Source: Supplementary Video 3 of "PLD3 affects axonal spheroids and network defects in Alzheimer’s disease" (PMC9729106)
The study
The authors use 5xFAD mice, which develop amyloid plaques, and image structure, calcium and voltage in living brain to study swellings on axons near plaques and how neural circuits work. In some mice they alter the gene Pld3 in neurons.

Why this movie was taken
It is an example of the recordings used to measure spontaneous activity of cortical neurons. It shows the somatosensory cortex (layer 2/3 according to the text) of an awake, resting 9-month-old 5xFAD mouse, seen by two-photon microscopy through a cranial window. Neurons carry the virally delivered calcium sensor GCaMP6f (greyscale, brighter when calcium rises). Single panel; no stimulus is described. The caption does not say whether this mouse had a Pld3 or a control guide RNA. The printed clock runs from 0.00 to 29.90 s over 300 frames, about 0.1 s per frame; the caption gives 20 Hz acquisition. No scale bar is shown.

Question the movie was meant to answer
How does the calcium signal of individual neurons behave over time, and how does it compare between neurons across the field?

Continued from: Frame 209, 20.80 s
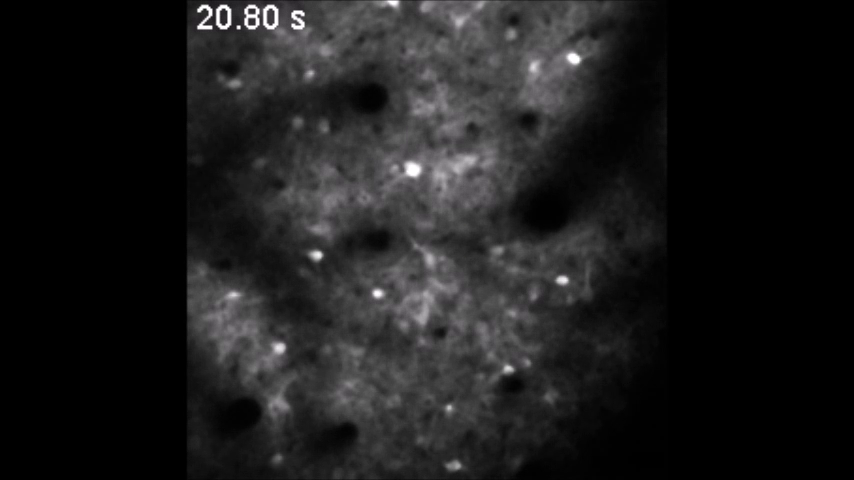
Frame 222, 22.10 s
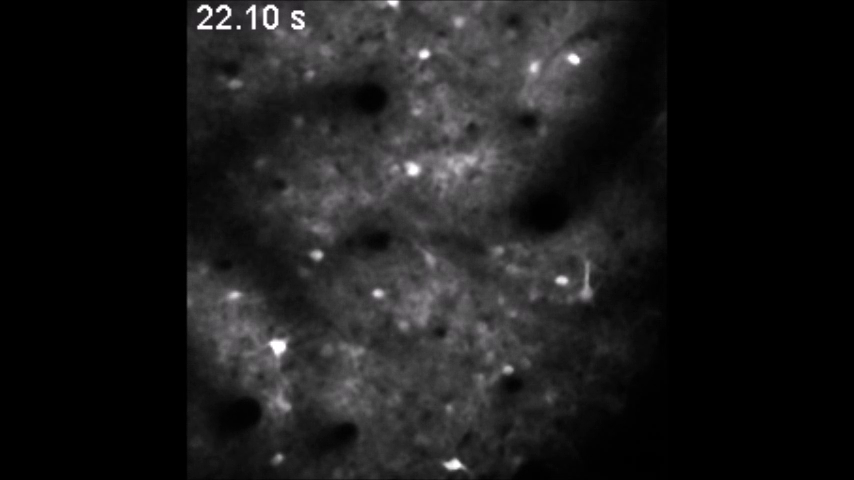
Activity moves on to four neurons spread across the field, while cells that led a second earlier clear their calcium. The triangular lower-left cell is already lit, then climbs from about 21.2-21.4 s until soma and short processes glow strongly by 21.9-22.1 s. Beside the bright right-hand cell, a neuron fills its upright dendrite and soma gradually, clearest from about 21.7 s; its neighbour barely changes. The bottom-edge cell also strengthens and shows processes. A compact cell above the central neuron emerges from about 21.4 s. The upright neuron takes more than a second to fill, longer than averaging of the recording explains, so repeated spikes are likely there; the others could follow briefer bursts.

The branches beside the lower-left vessel fade, and so do the pyramidal-like cell and neuropil below centre, while the spindle-shaped cell above them dims more slowly. A lower-left cell peaks near 21.4 s and declines.

Neuropil stays high at the upper right but ebbs by about 6% right of the central neuron, whose dendrite does not relight, so drive seems to have left that patch while remaining elsewhere.

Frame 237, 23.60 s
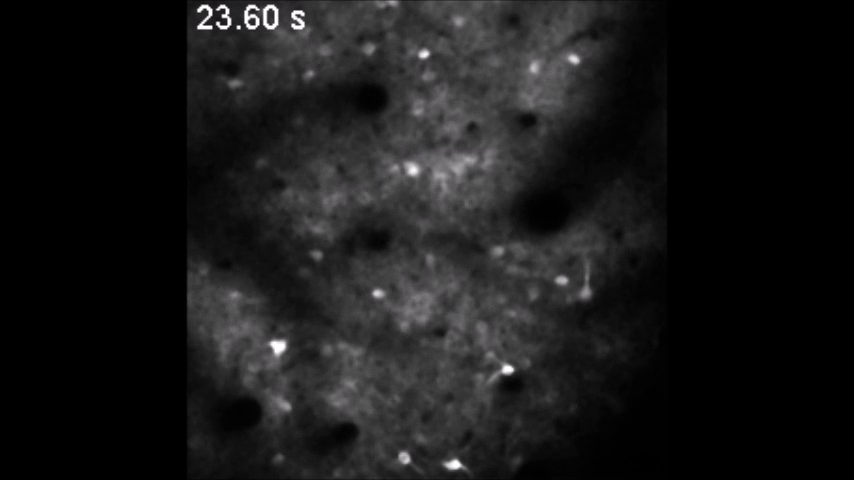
Field-wide background activity ebbs while two neurons in the lower field fire, with a small rise in the neuropil around them. The cell at the edge of the lower-right vessel brightens from about 22.8 s, and by 23.1-23.6 s two processes are lit along with its soma, as expected when calcium also rises in the neurites. A second cell, near the bottom edge, emerges around 23.1 s and by 23.6 s shows a ring-shaped soma and a thin process. The ring fits GCaMP6f kept out of the nucleus, so calcium is reported from the cytoplasm. Its already bright neighbour changes little.

Neuropil in the lower field rises by about 5% to a peak near 23 s, then falls, while upper regions dim throughout. Modest local input may therefore accompany these bursts, although part of the glow could be neurites of the active cells. The central neuron's soma weakens too. The triangular lower-left cell loses its short processes before its soma, and the upright dendrite fades slowly, probably as firing tapers and calcium is cleared. The spindle-shaped cell below centre sinks further. A modest cell at the upper left peaks near 22.9 s and begins to fade.

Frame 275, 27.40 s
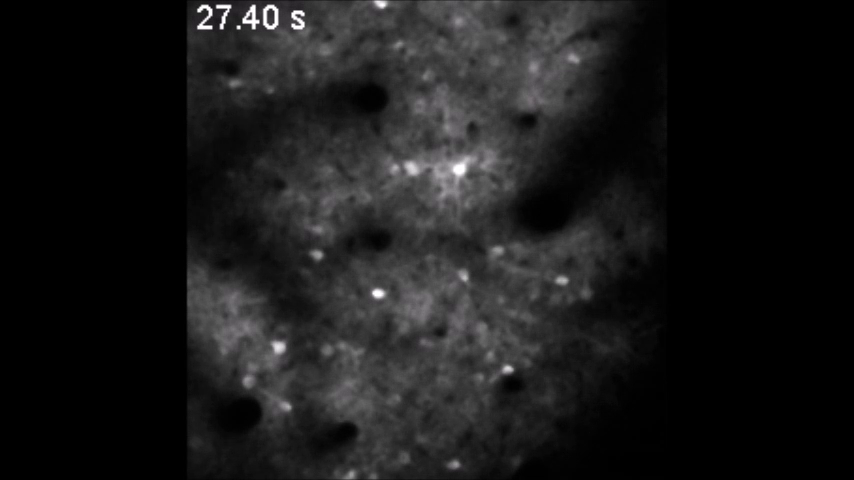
The network keeps passing activity between single cells through a quiet spell, then shows a small shared rise and an intense transient in a neuron right of the central one. Neuropil stays low until about 26 s, rises by some 8% to a peak near 26.9 s, and is already falling when this neuron lights up. Hidden in the glow at 26.8 s, its soma and radiating processes are strongly lit by 27.4 s, as after a spike burst. Because neuropil ebbs elsewhere but not here, much of the local glow may be its own dendrites; the central neuron beside it barely changes.

Earlier, a compact cell below the central vessel rises by 24.2-24.9 s and stays bright for over two seconds, probably through continued firing. A pyramidal-like cell to its right is faint at 25.5 s, then lights its soma and downward branches by 26.1 s. The branches dim ahead of the soma, which is still fading at 27.4 s. A round cell above the lower-left vessel follows a similar course, though distance makes a direct link doubtful. With the shared rise, the cell left of the central vessel and one at the top edge brighten.

The lower-field cells that burst near 23 s lose their processes, and the upright dendrite disappears, as calcium is cleared.

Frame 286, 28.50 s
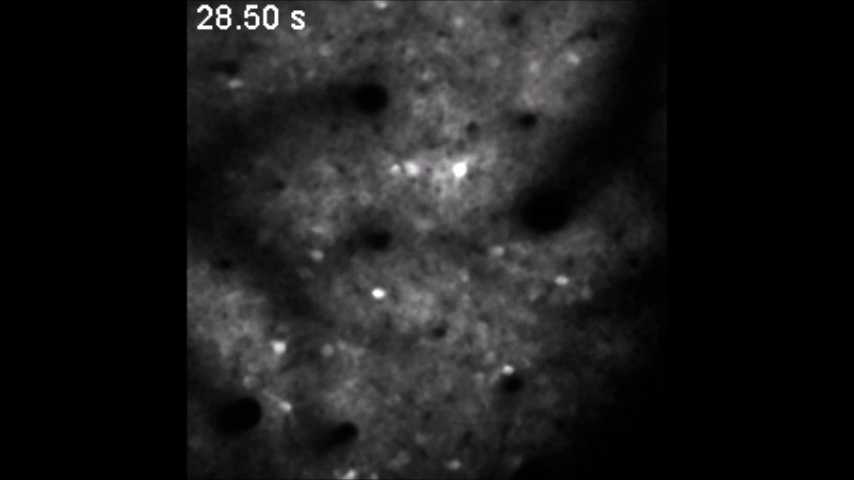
The neuron right of the central one completes its burst, and a broader neuropil rise follows. Its radiating processes, including a straight downward dendrite, are clearest around 27.6-27.8 s, thin from about 28.1 s and merge into the surrounding glow by 28.5 s, while the soma stays intensely bright. Thin dendrites probably clear calcium sooner, but this soma is at the display's maximum, so its own decay could be hidden. A separate cell at the bottom edge, dark before 27 s, peaks near 27.9 s and begins to fade, an independent burst.

Neuropil is still falling until about 27.9 s in most of the field, then strengthens everywhere by 28.3-28.5 s, including left of the central neuron and in patches farther below, probably through common input reaching many dendrites and axons. Before this rise the glow beside the bursting cell stayed higher than elsewhere, which fits a contribution from its own neurites; afterwards shared input adds to it. A small body on the central neuron's left also brightens.

The pyramidal-like cell below and the round cell above the lower-left vessel keep fading, so the rise does not re-engage them.

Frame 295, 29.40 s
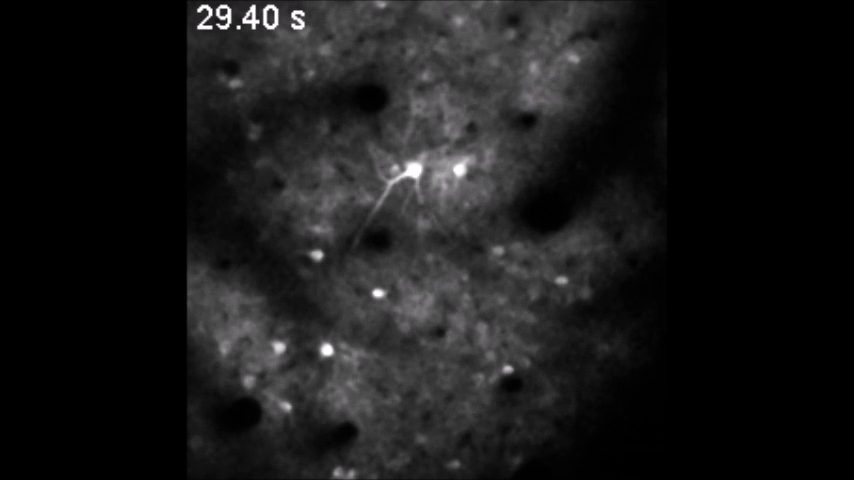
The central neuron again follows a shared neuropil rise with a strong calcium event of its own, while its right-hand neighbour recovers. Its soma and a faint stretch of dendrite brighten by 28.8 s, as the neuropil peaks; the long dendrite is clear by 29.0 s and keeps strengthening to 29.4 s, when finer branches below and above the soma also show. Backpropagating spikes cross such a dendrite in milliseconds, so this build-up is not a slowly travelling signal. Calcium accumulating over several spikes could explain it, but averaging in the recording alone would stretch an abrupt event over a similar time.

The neuropil dims from 28.8 s onward, so the burst outlasts the local drive. A round cell in the lower left climbs from about 28.8 s to intense brightness, the cell left of the central vessel strengthens, and a bottom-edge cell, itself now fading, gains a bright partner by 29.0 s. The neuron right of the central one begins to lose signal, probably as calcium is cleared. These opposite changes argue against a common focal shift.

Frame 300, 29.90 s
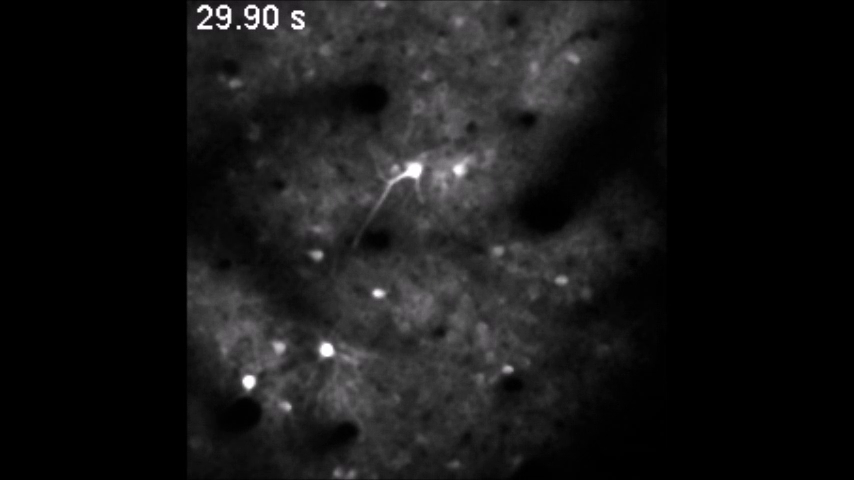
The shared drive keeps ebbing, with neuropil falling to its lowest level of the recording, yet two neurons in the lower left are strongly active as the recording ends. The round cell above the lower-left vessel, probably the one that was fading at 28.5 s, starts to brighten by 29.4 s, reaches intense brightness by 29.7 s and stays there, which fits a fresh spike burst. The round cell that climbed earlier remains intense, and thin processes radiating from its side and below it become clearer, probably its own neurites loading with calcium as the neuropil dims.

The central neuron has just passed its peak: its fine branches thin by 29.7-29.9 s, while the long dendrite keeps most of its signal and the soma stays at the display's maximum. The cell left of the central vessel and the bottom-edge pair dim too, so calcium clearance dominates there.

Over these 30 s, neurons fire mostly at their own times, with overlapping subsets joining irregular neuropil rises. Without plaque labels or the guide RNA identity, neither pattern can be tied to amyloid or Pld3.

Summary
Spiking cortical neurons admit calcium through voltage-gated channels and pumps clear it, so GCaMP6f follows their firing indirectly. In this awake, resting mouse, layer 2/3 neurons took turns being active for 30 s. Nine irregular neuropil rises, peaking near 2.7, 6.8, 8.7, 11.5, 15.5, 18.0, 21, 26.9 and 28.8 s, spread over most of the field and probably reflect shared input; each was accompanied or followed by transients in a different, overlapping subset of cells. The central neuron lit its long dendrite strongly around the rises at 2.7, 11.5, 18.0 and 28.8 s, weakly at 6.8 and 15.5 s, and not at the other three. Between rises, single cells fired alone, as in the soma-and-dendrite event by 10.2 s. Others, such as the triangular lower-left cell and an upright dendrite at 22.1 s, fired as a rise ebbed. A neuron right of the central one burst at 27.4 s. By 29.9 s two lower-left cells were intensely bright and the central neuron's dendrite was still lit. In cells whose somata were not clipped, dendrites dimmed before somata, probably because thin branches clear calcium faster.

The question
The movie answers this partly: individual neurons show irregular transients that typically halve in about 1 s after their peak (range about 0.4-3 s). Their rises last several tenths of a second, but the recording appears averaged over roughly 0.8 s, so rise times and spike numbers cannot be read. Few bright cells are truly steady; most rise or fall markedly at some point, and the central soma looks constant for long stretches partly because it reaches the display's maximum. Across the field, cells fire mostly at different times, as the differing active sets at 10.20, 16.80, 22.10 and 29.90 s show, whereas neuropil is much more coherent (correlation about 0.55-0.94 between regions). Several cells tend to peak 0.3-0.6 s after the neuropil. These are display intensities from a compressed movie, so event rates and true correlations need the raw data. One mouse, without plaque labels or known guide RNA, cannot show an effect of amyloid or Pld3.

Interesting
1. Neuropil rises are shared widely, yet each recruits only some somata. The central neuron is not special: cells at the upper right, upper left and top edge follow neuropil about as closely, whereas several close neighbours do not. In mouse visual cortex, neuropil is likewise far more coherent than cell pairs [PMC5519560]. I am fairly sure of the pattern, but nine events are few. Longer raw recordings, neuropil subtraction and shuffled-time controls would test it.

2. Some compact, evenly filled somata hold a high baseline beneath their transients. They may have nuclear sensor, which can distort activity [PMC9699699], high resting calcium or persistent firing. Hyperactive neurons have been reported near plaques [PMC5114608], but reduced excitatory activity has been found in layer 2/3 of another amyloid mouse under anaesthesia [PMC9718858]. My confidence in any one cause is low. Nuclear and plaque labels, with local spike blockade, could separate them.

3. Dendrites lose signal before somata in four cells with little or no clipping (near 10-12, 13-14, 22-25 and 26-28 s); in the clearest, the branches fell to about a sixth of their peak in one second while the soma kept over half. The central neuron looks similar, but its clipped soma cannot be compared. Faster dendritic clearance is likely; stronger or longer somatic calcium entry is possible. Unclipped data, a structural marker and voltage imaging would test it.

